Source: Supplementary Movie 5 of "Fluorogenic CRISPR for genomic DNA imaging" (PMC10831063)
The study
The authors build fCRISPR, a label for chosen DNA sites in living human cells. dCas9 and a guide RNA carrying Pepper hairpins hold a fluorescent protein that is degraded unless it binds Pepper. They test it for imaging several loci, their movement, telomeres, and DNA breaks.

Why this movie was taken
It is part of the work on double-strand breaks. Living U2OS cells stably express truncated 53BP1-Apple (red), a reporter for DNA breaks. They were transfected with active Cas9 and a guide cutting PPP1R2 on Chromosome 3, and with fCRISPR using YPet-tDeg (yellow) to mark a repetitive region about 36 kb from the cut site. Whole-cell z-stacks (slices about 2 µm apart) were taken every 0.5 h over 2.5 h on a spinning-disk confocal and rebuilt in 3D in Imaris. Clips from successive time points are joined, with time and captions printed; the viewing angle differs between frames, so apparent shape changes may not be real. What time zero marks is not stated. No scale bar value is given for the movie.

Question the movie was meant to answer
How does the 53BP1 signal behave over time, in relation to the marked Chromosome 3 loci, in a cell given Cas9 against PPP1R2?

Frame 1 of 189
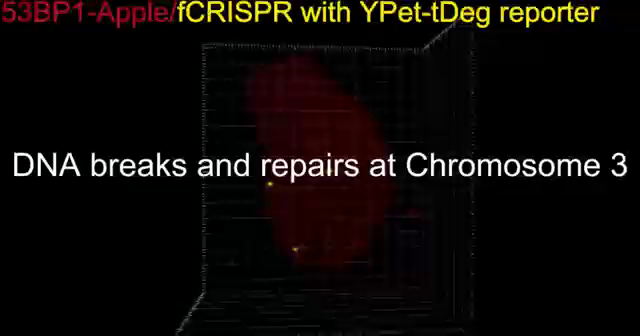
The movie follows one living U2OS nucleus in which two reporters let us ask whether a chosen stretch of chromosome is broken. fCRISPR marks the address: dCas9 and its Pepper-bearing guide settle on a repeat on Chromosome 3, and YPet-tDeg survives only when Pepper binding shields its degron, so unbound reporter is destroyed and the locus stands out. Active Cas9 cuts PPP1R2 about 36 kb away.

In other work, such a break activates ATM, which phosphorylates H2AX; RNF8 and RNF168 then ubiquitinate the surrounding histones, and 53BP1 gathers on nucleosomes carrying that mark together with H4K20me2 [PMC7666136], over hundreds of kilobases or more. A focus raised by this cut should therefore appear beside or over the YPet spot, and fade once repair is complete. The truncated 53BP1 reports this modified chromatin rather than the cut DNA itself.

At present 53BP1-Apple is spread through the nucleus with no clear focus, suggesting a mostly unrecruited pool, although the caption and the coarse first frame could hide a weak one. YPet marks two distinct loci near the edge of the nucleus in this view, and perhaps a fainter third behind the caption; U2OS cells are aneuploid, so more than two copies would be plausible. Neither clear locus carries an obvious 53BP1 focus, so nothing yet shows a break there.

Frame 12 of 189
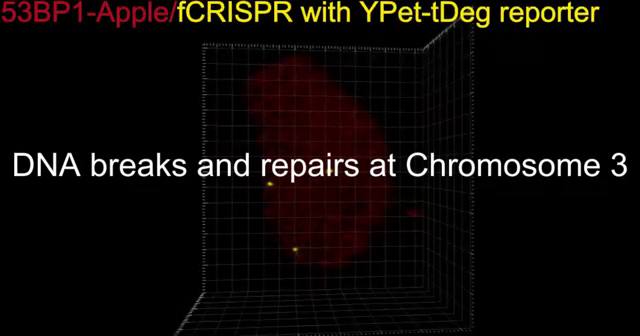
The cell has not visibly changed: 53BP1-Apple is still spread through the nucleoplasm without a clear focus, and the YPet-marked loci hold their places. This is still the title view, apparently one time point, so the stillness says nothing about how fast Cas9 cuts or how the loci move.

The clearer picture does strengthen the case for a third Chromosome 3 locus, deeper within the nuclear outline and partly behind the caption. Three copies would fit an aneuploid U2OS cell, although replicated sister loci can also add spots. Each copy would be a separate target for Cas9, so the cell could have one cut while the others remain intact or already rejoined. None of the three has an evident 53BP1 focus, but the caption limits that judgement for the third. A small 53BP1-Apple patch outside the main nucleus carries no YPet; it might be a micronucleus, but without a DNA stain that is only a guess.

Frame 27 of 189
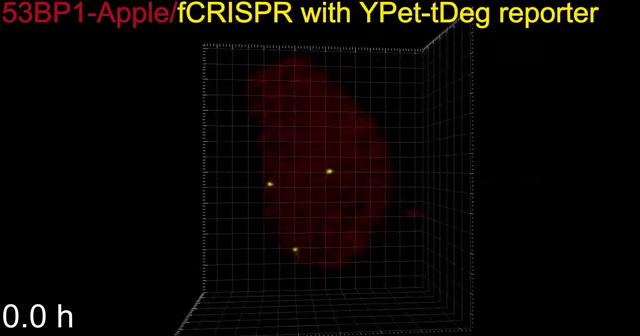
At the printed 0.0 h, the cell shows no visible break response at any marked copy of Chromosome 3. With the caption gone, YPet reveals three separate loci, two near the nuclear edge in this view and one well inside the outline. The third is about as bright as the others, so it only seemed fainter because of the caption. 53BP1-Apple stays diffuse, with no focus at any of them.

This makes a useful baseline: fCRISPR occupies all three repeats without visibly gathering 53BP1, so a focus that later forms beside one would be hard to blame on dCas9 binding alone. It does not prove the DNA is intact. Cas9 may not yet have cut, may still be holding the cut ends, which in other work can delay their detection, or a cut may already have been rejoined.

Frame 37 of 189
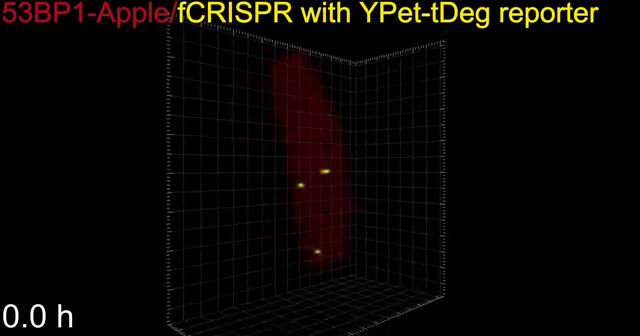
The cell itself has not changed: this is still 0.0 h, and the nucleus narrows only because the reconstruction turns toward its side. The oblique view strengthens the baseline, since 53BP1-Apple still shows no compact focus at any YPet-marked Chromosome 3 locus. A strong focus hidden behind a locus in the first view should now be easier to separate, so most of the reporter is probably still unrecruited, although a weak focus could be lost in the diffuse pool.

All three loci remain within the nuclear signal, with two still close to the same side of the nucleus, which supports their peripheral position. The more interior locus now looks drawn out. Coarse z-sampling could stretch it this way, so the shape is not evidence of decondensed chromatin or separated sister loci. The 53BP1-Apple patch outside the nucleus fades against the nuclear edge as the view turns, which does not show that it moved or dispersed.

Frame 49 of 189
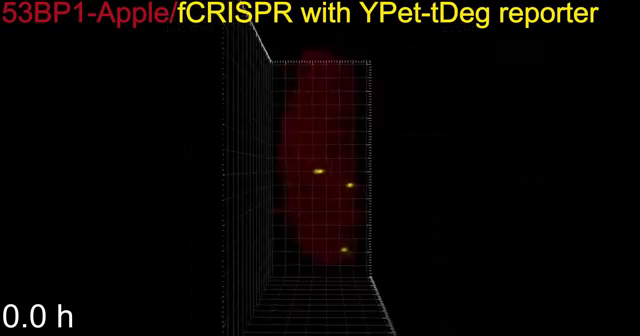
The cell is still at 0.0 h, and no copy of Chromosome 3 shows a visible 53BP1 response from either side of the nucleus. As the view passes edge-on and opens from the other side, 53BP1-Apple stays a diffuse nuclear pool with no compact focus beside any YPet locus. A strong focus masked by viewing direction is now less likely, though a weak or very small one could still be missed.

The edge-on nucleus is a thin slab, as expected for a spread, adherent U2OS cell. All three loci lie within its thickness, supporting true nuclear positions. Two remain near the same nuclear side, which now faces the opposite way. Their crossing with the interior locus is perspective, not chromatin movement. The interior locus stays drawn out; axial blur probably contributes, but closely spaced sister loci cannot be excluded. The faint extranuclear 53BP1-Apple patch appears to re-emerge at the opposite edge, consistent with a fixed structure.

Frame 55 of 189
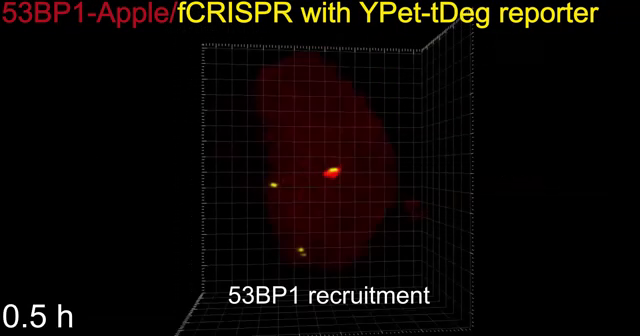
Within the half hour between stacks, the cell has mounted a break response at one copy of Chromosome 3. A compact 53BP1-Apple focus now sits against the interior YPet locus, which had none at 0.0 h. It is the only obvious focus in the nucleus, so a Cas9 cut at nearby PPP1R2 is far likelier than a random break, though the cut itself is not seen. The focus is larger than the YPet spot and extends to one side of it, as expected if 53BP1 has gathered on a broad domain of modified chromatin that includes or adjoins the repeat.

The two peripheral loci carry fCRISPR but no focus, so dCas9 binding alone does not explain recruitment; those copies may be uncut, or already rejoined. The locus near the nuclear end now resolves as a close pair, probably replicated sisters. A faint companion was already hinted at 0.0 h, so the split need not be new.

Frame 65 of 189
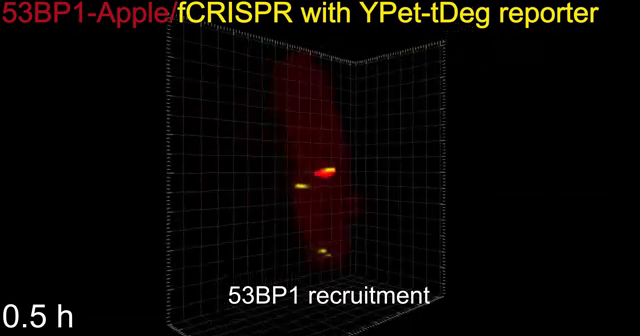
The cell is still at 0.5 h; only the view turns toward the edge of the nucleus, and that tests whether the break response truly sits at this copy of Chromosome 3. The 53BP1-Apple focus stays joined to the interior YPet locus from the oblique angle, so the two are neighbours in depth as well, not separate structures that happened to line up.

The locus sits toward one end of the focus, with most of the 53BP1 extending to the other side. The 36 kb to the cut probably spans too little distance to explain this, so the offset more likely reflects an uneven domain of modified chromatin around the break, although a shift between the two channels in depth could add to it.

The peripheral loci still show no focus, making a hidden response there less likely. The unsplit peripheral locus now lengthens in the same direction as the interior one, which favours axial blur over sister loci for the interior spot's drawn-out shape.

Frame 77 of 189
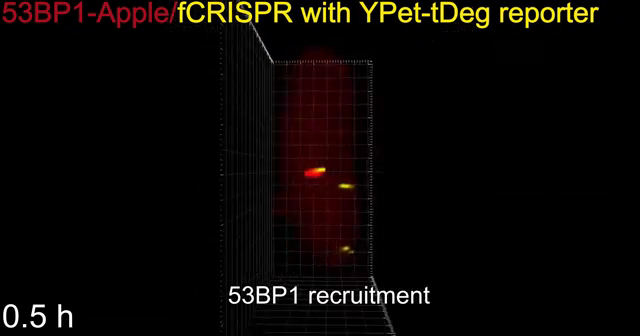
The cell is still at 0.5 h, with its break response confined to one copy of Chromosome 3. As the view passes through the nuclear edge to the opposite face, the 53BP1-Apple focus stays joined to the interior YPet locus. The unsplit peripheral locus, by contrast, crosses from one side of the focus to the other, so it is truly separate. Neither it nor the paired locus shows a focus from this side, which makes recruitment to only one copy more secure.

The edge-on view makes me less sure of my earlier reading of the offset. Much of it runs through the thin depth of the nucleus, where slices about 2 µm apart or a depth shift between channels could produce or exaggerate it. A smaller offset along the nuclear length persists and is harder to explain that way; it probably reflects 53BP1-marked chromatin extending unevenly from the repeat. The focus's apparent span across much of the nuclear thickness is likewise probably inflated by axial blur.

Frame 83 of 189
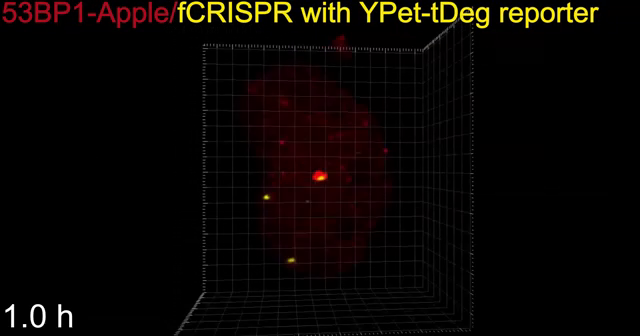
The cell is keeping its break response at the same copy of Chromosome 3: at 1.0 h the 53BP1-Apple focus still surrounds the interior YPet locus, and the two peripheral loci still have none. A focus present at both stacks suggests slow repair or renewed cutting after accurate rejoining, though half-hour sampling cannot exclude loss and re-formation.

In this near face-on view YPet lies toward one margin of the larger focus, and along the nuclear length it is the opposite margin from the one it took at 0.5 h. A fixed lateral shift between channels cannot produce both, so 53BP1 probably does spread unevenly from the repeat, and the marked chromatin, or the repeat within it, has shifted in half an hour.

Several small, weak 53BP1 spots now stand out elsewhere without YPet. They may be spontaneous damage, off-target cuts, or the nuclear bodies 53BP1 forms in G1 over damage inherited from the previous cycle [PMC5751214]; the diffuse pool is also dimmer than at 0.5 h, so a display change could reveal spots already there. The earlier extranuclear patch beside the nucleus is gone from view, and another lies beyond one nuclear end. The paired locus now looks like one slightly elongated spot; its sisters may have drawn closer, or the pair may simply be unresolved from this angle.

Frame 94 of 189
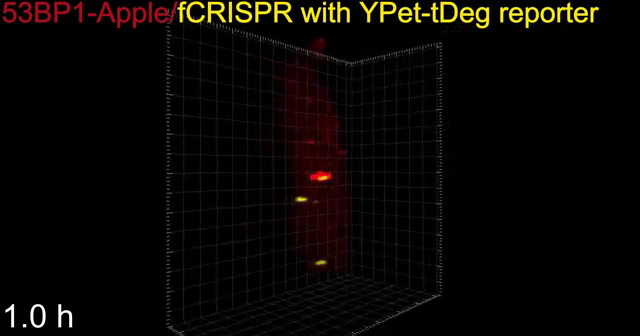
The cell is still at 1.0 h, and its break response stays at the one interior copy of Chromosome 3. As the view turns toward the nuclear edge, the 53BP1-Apple focus remains joined to its YPet locus, while both peripheral loci stay bare, so no focus was hiding behind them. 53BP1 now extends to both sides of YPet through the depth, so the repeat seems embedded in the marked domain. YPet still sits at one margin across the nucleus, again favouring uneven spread of modified chromatin over a depth artefact. All the loci lengthen along depth together, mostly from axial blur.

Several weak 53BP1 spots turn with the nucleus, so they are probably real small accumulations; their cause remains unknown. The formerly paired locus still shows one spot from this angle, making viewing direction a less likely explanation. Its sisters may have drawn closer, though depth blur could still merge them.

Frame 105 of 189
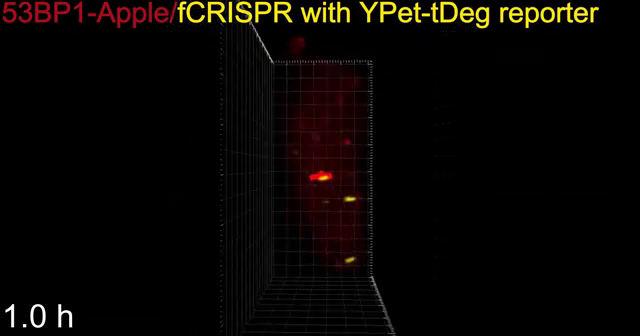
The cell is still at 1.0 h, and seen through the nuclear edge and from the opposite face its break response remains at one copy of Chromosome 3. The 53BP1-Apple focus stays joined to the interior YPet locus, whereas the nearer peripheral locus crosses from one side of it to the other and stays bare. YPet keeps to the same margin along the nuclear length throughout, opposite to the margin it held at 0.5 h. Channel misalignment would push YPet the same way in both stacks, so this favours 53BP1-marked chromatin reaching unevenly from the repeat.

Two weak 53BP1 spots swap sides as the nucleus turns, consistent with small, fixed accumulations near opposite nuclear margins; the dimming of one with angle is not evidence of repair. A very faint YPet-like spot, already present face-on, stays apart from the nearer peripheral locus. It may be a weakly labelled site or a small reporter aggregate, and is too dim to count as another copy. The formerly paired end locus still appears single.

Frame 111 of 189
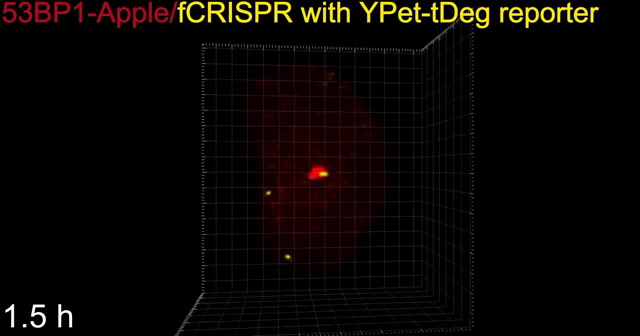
At 1.5 h the cell is still holding its break response at the same copy of Chromosome 3, and the response has grown. The 53BP1-Apple focus against the interior YPet locus covers about 60% more of the near face-on view than at 1.0 h, although the diffuse nuclear pool is no brighter, so the marked domain has probably spread or loosened rather than begun to clear. This is the third consecutive stack with a focus, spanning an hour, which fits a break that is slow to rejoin or one cut again by Cas9 after accurate repair; half-hourly snapshots cannot tell these apart. The two peripheral copies still carry fCRISPR without a focus, so they remain uncut, rejoined or below detection.

YPet sits at one margin of the focus, with 53BP1 spreading mainly to the other side. In this near face-on view the interior locus is drawn out, about as much as at 0.5 h, while the peripheral loci are compact, so axial blur alone does not explain its shape well. Unresolved sister loci, loosened chromatin or local motion during imaging are possible.

Weak 53BP1 spots remain scattered without YPet. The end locus shows only a faint tail, so its earlier pairing is unresolved.

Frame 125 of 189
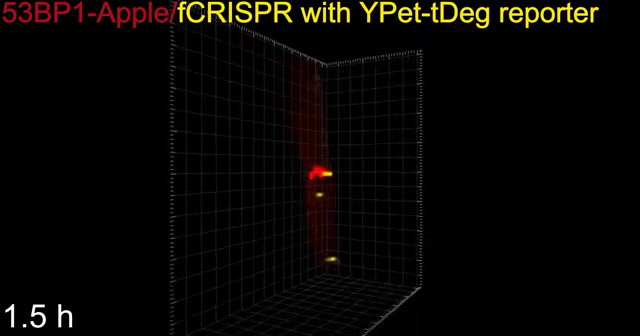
The cell is still at 1.5 h, and its break response remains tied to one copy of Chromosome 3. As the view turns almost edge-on, the 53BP1-Apple focus stays joined to the interior YPet locus, while both peripheral copies, now clear of other structures, still show none.

The focus looks like a bent, lobed body reaching through much of the thin nucleus, with YPet at the end nearer one nuclear face. At 1.0 h, 53BP1 extended to both sides of YPet in depth, so a constant depth shift between channels does not easily explain both stacks. The marked chromatin may have rearranged around the repeat, or gained and lost 53BP1 in different parts, though coarse slices or motion between channel exposures could also contribute.

Both peripheral loci lengthen along depth as the view turns, confirming axial blur. The interior locus was already drawn out nearly face-on, so blur still does not fully explain its shape.

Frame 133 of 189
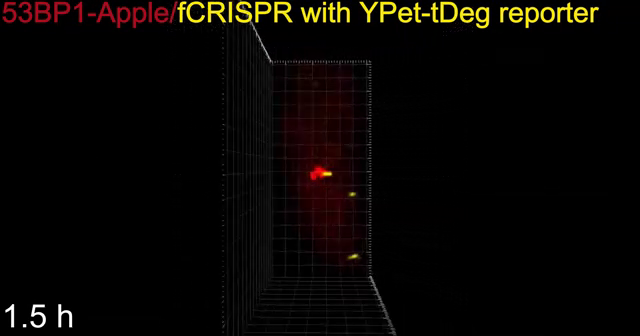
The cell is still at 1.5 h, and from the far side of the nucleus its break response remains confined to the interior copy of Chromosome 3. As the view passes edge-on and begins to open onto the opposite face, the 53BP1-Apple focus stays joined to its YPet locus, while the peripheral copies swing clear of it and remain bare. No focus was hiding behind them.

The focus keeps its bent, lobed outline through the turn, so the lobes are probably parts of one connected body rather than separate foci lined up by chance. In other work, irregular 53BP1 foci change shape within minutes and contain subcompartments, whereas compact ones stay still [PMC12461648], so an unevenly marked domain around a single break is enough to explain it; breaks on two sister copies are a more speculative reading. From this angle the interior YPet signal is longer than that of the nearer peripheral copy, but this says little about sisters: that peripheral copy was about twice as long through depth at 0.5 and 1.0 h, so such lengths probably depend mostly on how many coarse slices catch a locus. The end locus keeps only a faint extension, leaving its pairing unresolved.

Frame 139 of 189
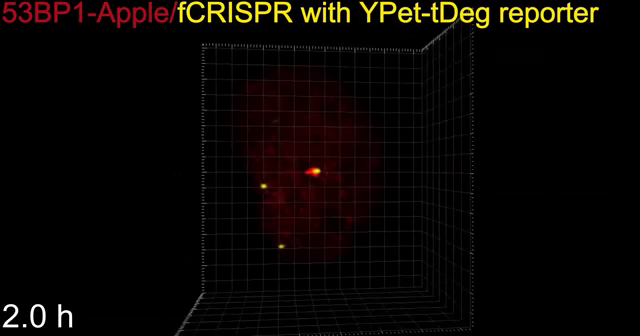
At 2.0 h the cell is still marking one copy of Chromosome 3 as broken, but the mark has shrunk. The 53BP1-Apple focus remains on the interior YPet locus in a fourth consecutive stack, now spanning 1.5 h, so the response has not resolved. Slow rejoining or repeated cutting by Cas9 both remain possible.

Seen near face-on, the focus covers less than half the area it had in the comparable view at 1.5 h and is more tapered, with YPet overlapping its broader end. The diffuse 53BP1 pool is no dimmer than before, so display is unlikely to account for the loss; 53BP1 has probably begun to leave the outer parts of the domain, or the marked chromatin has compacted, although depth is hidden in this view. The interior YPet locus is only slightly shorter than at 1.5 h and somewhat broader, so the repeat itself shows no clear recompaction.

Both peripheral copies keep fCRISPR without a focus, and the end locus appears single. Weak 53BP1 patches lie near the other peripheral copy but do not gather on it.

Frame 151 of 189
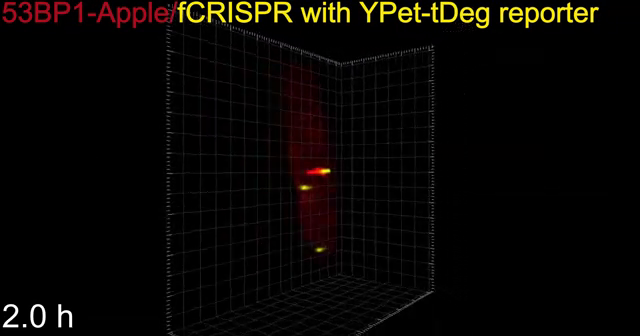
The cell is still at 2.0 h, and its break response remains at one copy of Chromosome 3. As the view turns almost edge-on, the 53BP1-Apple focus stays joined to the interior YPet locus, while both peripheral copies remain bare.

The depth hidden face-on now shows: the focus is longer than it looked, but forms a slim, nearly straight taper rather than the bent, lobed body of 1.5 h. It covers about a third less area than in the matching view of that stack, at a similar or brighter nuclear pool, so the marked domain has shrunk from this direction too. 53BP1 leaving its outer parts or the chromatin compacting would both do this, and the projected area cannot say which. YPet again sits at the end nearer one nuclear face, as at 1.5 h but unlike 1.0 h; a depth shift between channels could contribute.

All three YPet loci now lengthen with depth, mainly from axial blur. The interior one is still the longest, as it was edge-on at 1.5 h, so its YPet signal has not visibly contracted along with the focus. The weak 53BP1 patch by the nearer peripheral copy stays separate from it, giving no sign of a second marked break there.

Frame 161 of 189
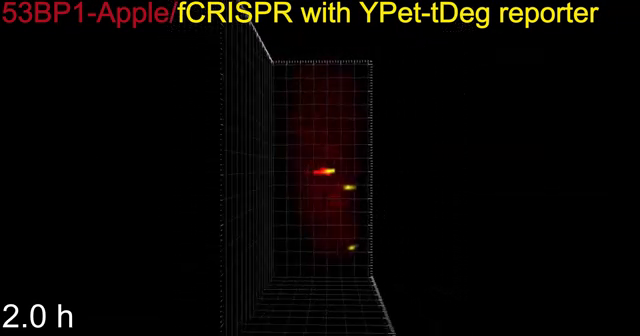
The cell is still at 2.0 h, and from the opposite side of the nucleus its break response remains at one copy of Chromosome 3. As the view passes edge-on and opens again, the 53BP1-Apple focus stays joined to the interior YPet locus. The nearer peripheral copy crosses from one side of it to the other and, like the end copy, stays bare.

The focus remains a slim, nearly straight taper through the turn, so its loss of the bent, lobed form seen at 1.5 h is not just a matter of angle. YPet, however, keeps to the same end while the view crosses edge-on, as expected if their offset runs mainly through depth. At this stack it is therefore weak evidence for uneven chromatin spread, since a depth shift between channels could produce it. Edge-on, the focus and YPet together span about the whole nuclear thickness, so axial blur probably exaggerates their length.

The weak 53BP1 patch near the peripheral copy reappears still separate from it.

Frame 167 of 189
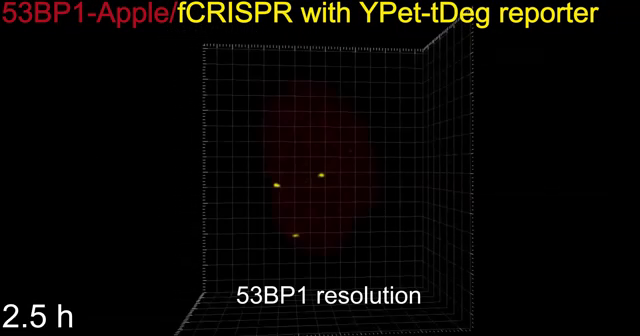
The cell has cleared the break response from its one marked copy of Chromosome 3. At 2.5 h the interior YPet locus stands alone, with no more 53BP1-Apple around it than the bare peripheral copies have, where it was strongly gathered half an hour earlier. All three loci stay labelled in the same relative arrangement, so the focus was not lost through mistaken identity or a vanished locus. The nuclear 53BP1 pool also looks dimmer by about a quarter, probably in part from display or bleaching, but that is far too little to hide so strong a focus.

The whole nucleus is also smaller: its outline covers about a quarter less area and the three loci lie some 15-20% closer together, in an unchanged reconstruction frame. A dimmer display could trim the outline but not draw the loci together, so the nucleus has probably contracted, perhaps as the cell partly retracts, unless this stack was scaled differently.

The focus was present in stacks from 0.5 to 2.0 h, so if continuous it lasted at least 1.5 h and less than 2.5 h. Rejoining is the likeliest cause: in other work, chromatin then loses its ubiquitin marks and 53BP1 disperses. An indel at PPP1R2 could also stop Cas9 recutting it. Persistent fCRISPR shows the repeat survives, not that the cut was repaired accurately; without sequence, 53BP1 loss alone cannot prove repair.

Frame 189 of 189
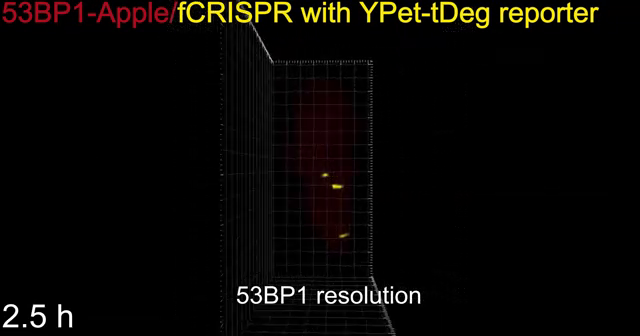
The cell is still at 2.5 h, and the break response stays cleared at every angle. At 2.0 h the 53BP1-Apple focus was longest through the nuclear depth, so an edge-on view should reveal any sizeable remnant. The interior YPet locus stays bare as the view passes edge-on and opens from the other side, as do both peripheral copies. The weak 53BP1 spots seen earlier are also no longer evident, so a dimmer display or bleaching may hide faint residues, but is unlikely to erase so strong a focus.

The nucleus stays smaller from every side and is no thicker edge-on than at 2.0 h, so simple rounding into a taller shape is not seen, though slices about 2 µm apart would miss modest thickening. The interior locus is now shorter through depth and fainter than the nearer peripheral one, the reverse of 1.5 h. The peripheral copy was just as short in depth at 0.0 and 1.5 h without ever gaining a focus, so this probably reflects how many slices catch a locus rather than chromatin recompacting after repair.

Overall, one of three marked copies gained 53BP1 by 0.5 h and lost it between 2.0 and 2.5 h, most simply one episode of breakage and rejoining. Recutting within it, and the accuracy of repair, remain unseen.

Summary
In this U2OS nucleus, fCRISPR keeps three Chromosome 3 sites visible while Cas9 targets PPP1R2 about 36 kb away. YPet-tDeg survives only when bound to Pepper, so it marks the address; truncated 53BP1-Apple reports chromatin modified around a break. In other work, ATM signalling and RNF168-dependent ubiquitination create that binding platform [PMC7666136].

At 0.0 h all three loci carry fCRISPR, and 53BP1 is diffuse. By 0.5 h 53BP1 has gathered in a compact focus joined to the interior locus, while the two peripheral loci stay bare. The focus persists at 1.0 h, is largest, bent and lobed at 1.5 h, and at 2.0 h covers less than half its 1.5 h area face-on and about a third less edge-on. It is gone at 2.5 h although all three loci persist. The nucleus is also smaller at 2.5 h. The simplest reading is one episode of breakage and rejoining. Cas9 might also have recut the site between stacks, and neither cutting nor ligation is seen directly.

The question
The movie clearly shows how 53BP1 behaves at the marked loci. It is absent at 0.0 h (frames 27–49), joins one of three loci by 0.5 h (frame 55), grows to 1.5 h (frame 111), shrinks by 2.0 h (frame 139) and is lost by 2.5 h (frames 167–189). If continuous, the focus lasted at least 1.5 h and less than 2.5 h, near the shorter end of the 2–4 h the authors' supplement reports for most of 35 cells. Rotated views support true proximity and show no focus on the other two copies.

It answers only partly whether this is Cas9 breakage followed by repair. Location makes a targeted cut likely, but one cell, no control within the movie, half-hour sampling and no sequence leave cause and repair outcome inferred. In the same paper's Movie 6, one copy loses its focus and gains another about an hour later, so clearance at the last stack here need not be final.

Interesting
1. Only one copy responds. The others may have been uncut, already edited or repaired between stacks; chromatin state could influence this. In Movie 6 two copies in one nucleus gain and lose foci at different times, so copies can respond independently. The pattern is clear here, its cause unknown. Faster imaging of many cells, followed by allele-resolved sequencing, would test it.

2. Seen near face-on, the interior YPet locus is about 1.3–1.7 times longer in all four stacks with a focus than at 0.0 or 2.5 h, while the bare loci mostly stay compact. Damaged chromatin may loosen, or sister loci may separate. Confidence is low to moderate: one bare locus also lengthened at 1.0 h, and length through depth mostly reflects coarse slices. Finer, simultaneous two-channel stacks with flanking loci and a cell-cycle marker, compared with cells lacking the cutting guide, would help.

3. Weak 53BP1 spots without YPet are visible from 1.0 to 2.0 h but not at 2.5 h. They could be off-target or spontaneous breaks, or G1 nuclear bodies. Confidence is low, since display may differ between stacks. Fixed-display imaging, γH2AX staining, a non-targeting guide and off-target sequencing would distinguish these.

4. Between 2.0 and 2.5 h the nuclear outline loses about a quarter of its area and the loci lie 15–20% closer together. Contraction of the nucleus is likely, though a rescaled stack is possible; whether it relates to repair or to cell stress is unknown. Raw stacks with a membrane or DNA marker would settle it.

